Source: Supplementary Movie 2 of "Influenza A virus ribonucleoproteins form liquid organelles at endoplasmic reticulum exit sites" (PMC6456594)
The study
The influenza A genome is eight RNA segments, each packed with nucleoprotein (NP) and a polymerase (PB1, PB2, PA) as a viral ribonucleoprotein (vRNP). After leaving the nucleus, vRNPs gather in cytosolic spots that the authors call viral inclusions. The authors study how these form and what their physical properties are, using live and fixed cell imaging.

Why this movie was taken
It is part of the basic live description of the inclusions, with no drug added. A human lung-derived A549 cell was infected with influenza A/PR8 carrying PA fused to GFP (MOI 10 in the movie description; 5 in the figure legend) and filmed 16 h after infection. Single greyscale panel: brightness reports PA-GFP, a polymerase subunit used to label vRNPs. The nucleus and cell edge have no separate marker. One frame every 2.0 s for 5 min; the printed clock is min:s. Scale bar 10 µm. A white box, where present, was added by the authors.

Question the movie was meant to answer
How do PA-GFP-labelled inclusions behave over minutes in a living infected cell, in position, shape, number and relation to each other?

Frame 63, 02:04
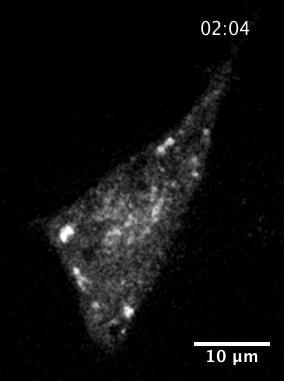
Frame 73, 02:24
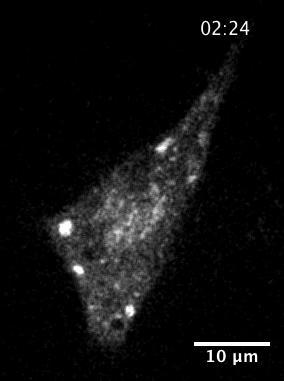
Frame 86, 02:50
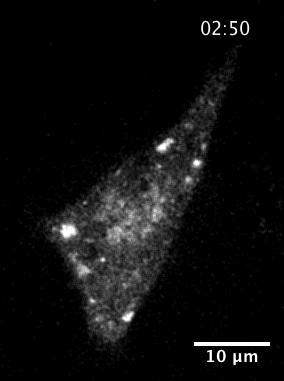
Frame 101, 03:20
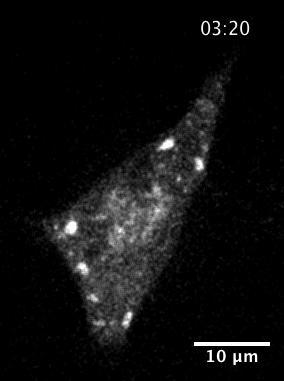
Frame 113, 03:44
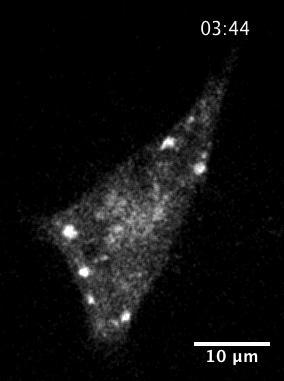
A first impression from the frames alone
Two neighbouring inclusions loosen over overlapping periods and compact almost together. Seen: the lower-border body is loose from 02:36 and contracts at 03:14; the corner body is stretched from about 02:56 and is round by 03:16. Faint beads and haze lie along the border between them at 02:50-03:08, while the upper-margin and opposite-edge bodies stay bright, which argues against whole-cell defocus. Inference: one local event, such as movement of shared ER or microtubules or a change in the cell edge, may deform both, and the border strip could exchange vRNP material. The notes describe the two bodies separately. One coincidence in one cell is weak evidence, and a local tilt of this margin could mimic it.

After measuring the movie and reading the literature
Two nearby virus droplets loosen, probably by coincidence
In one cell, two influenza inclusions 6 µm apart each lost and regained their compact shape within about 40 seconds, but they started 20 seconds apart and changed differently, and this single coincidence is not enough to show that they are linked.

Tests that could not be run come first: this movie has no ER or microtubule marker, no volumes and no photoactivation, so the cause of the shape changes and any exchange between the bodies are untested. The evidence is one pair in one cell.

Influenza ribonucleoproteins gather in soft cytosolic inclusions that merge, split and round up. Here two of them on one margin loosen over overlapping periods. The lower-border body loses 45% of its core signal in frames 79-81, the first drop in one 2 s frame, with a 25% fall in total. It partly tightens in 82-85, loosens again, and snaps back at 98. The corner body stays compact until 87, dims at 89, is a rod in 90-95 and is compact by 96-99. Onsets are 20 s apart, recoveries about 4 s apart, and the changes differ in kind, so the observation holds in part.

Whole-cell defocus is very unlikely: nuclear texture, left cell edge and the upper body are steady. A shared tilt is unlikely because the corner is at full brightness while the lower body is dim. The lower body alone may have moved in z.

Coupling is not supported. Core correlation is 0.09 and signal -0.17; elongation reaches 0.27 (p=0.08), but a pair 20 µm apart gives 0.30. No corner episode of two starts within two frames of a lower one; one of two ends so, p=0.37. In 0 of 4 other movies do neighbours exceed distant pairs at p<=0.05.

Several results lean the other way. Disturbed frames overlap 7 times against 2.4 expected (p=0.08, pair chosen for its overlap), the largest excess of six pairs. The corner's other episode, 57-59, just precedes a lower one, 60-66. Among the five steadiest bodies here, near pairs exceed far ones in core brightness (p=0.03) and nearly in elongation (p=0.06), but with two near pairs, and it is one of 24 tests. The control finds two injected synchronous events in 94% of trials and one in only 65%. A single shared event therefore stays possible, at about 10%.

The source paper describes easy deformation, fission, fusion and re-rounding; Fig. 2d uses this movie at other times. PMC10695400 links inclusion fission, fusion and movement to the ER and microtubules. Paired timing was not found, but it is not shown to exceed chance. I conclude (inference, about 75%) that two ordinary deformations overlapped.

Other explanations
1. One local mechanical event (ER, microtubules, margin) disturbed both: about 10%. For: same margin, recoveries 4 s apart, overlap 7 vs 2.4, staggered 57-66 sequence, steady-body p=0.03. Against: staggered onsets, core r=0.09, left cell edge stable to a few px, 0 of 4 other movies. Mechanism untested.
2. Local focus or tilt moved both: about 10%. For: lower total falls 25% in the first three loose frames and returns; bead dips in frame 80. Against: corner keeps full brightness in 79-87 while the lower is dim; bead recovers by 81-82 while the lower stays loose later. Movement in z of the lower body ALONE remains quite possible and fits inside the leading explanation.
3. Material exchange along the strip: about 5%. For: faint beads. Against: strip keeps brightening after recovery; no mirror-image gain and loss. Not directly testable here.
4. Whole-cell defocus, bleaching or repeated frames: under 2%; upper body stays bright (core 145-147 in the episode, 128 before), nuclear texture flat.

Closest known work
PMC6456594 (source, opened by keyword; nearest): same movie; deformation, fission and re-rounding of single inclusions. 
PMC10695400 (opened by keyword): ER supports fission, fusion and sliding of Rab11a/viral inclusions; Rab11a structures hop on and off microtubules. Its 'synchronized' refers to vRNP with Rab11, not two inclusions. 
PMC10607852 (opened by keyword): irregular shape explained by microtubules, ER, fusion and fission; different focal treatments give different shape results. 
PMC10154025 (opened by keyword): fusion and fission; nocodazole used to reduce stochastic motion. 
PMC10088059 and PMC5680169 (abstract openings only): ER contacts of membraneless organelles; vRNPs and Rab11 on remodelled ER. 
Left as new: only the paired timing of one episode, which is not shown to exceed chance.

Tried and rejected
Fixed-window radius correlation r=0.65: windows held two bodies in early frames; tracked value -0.11. Strip pulse: rise persists. A check crashed and was rerun as a check. A check's micrometre axis used a wrong scale (10/170), intensities unaffected. Automated tracks include faint spots, and in Movie 5 two bodies wander over the nucleus; restricting to steady bodies leaves 5 in this movie, 7 in Movie 4, 4 in Movie 5 and too few in Movies 1 and 6. Six searches returned no title or abstract opening on synchronised deformation of separate viral inclusions.

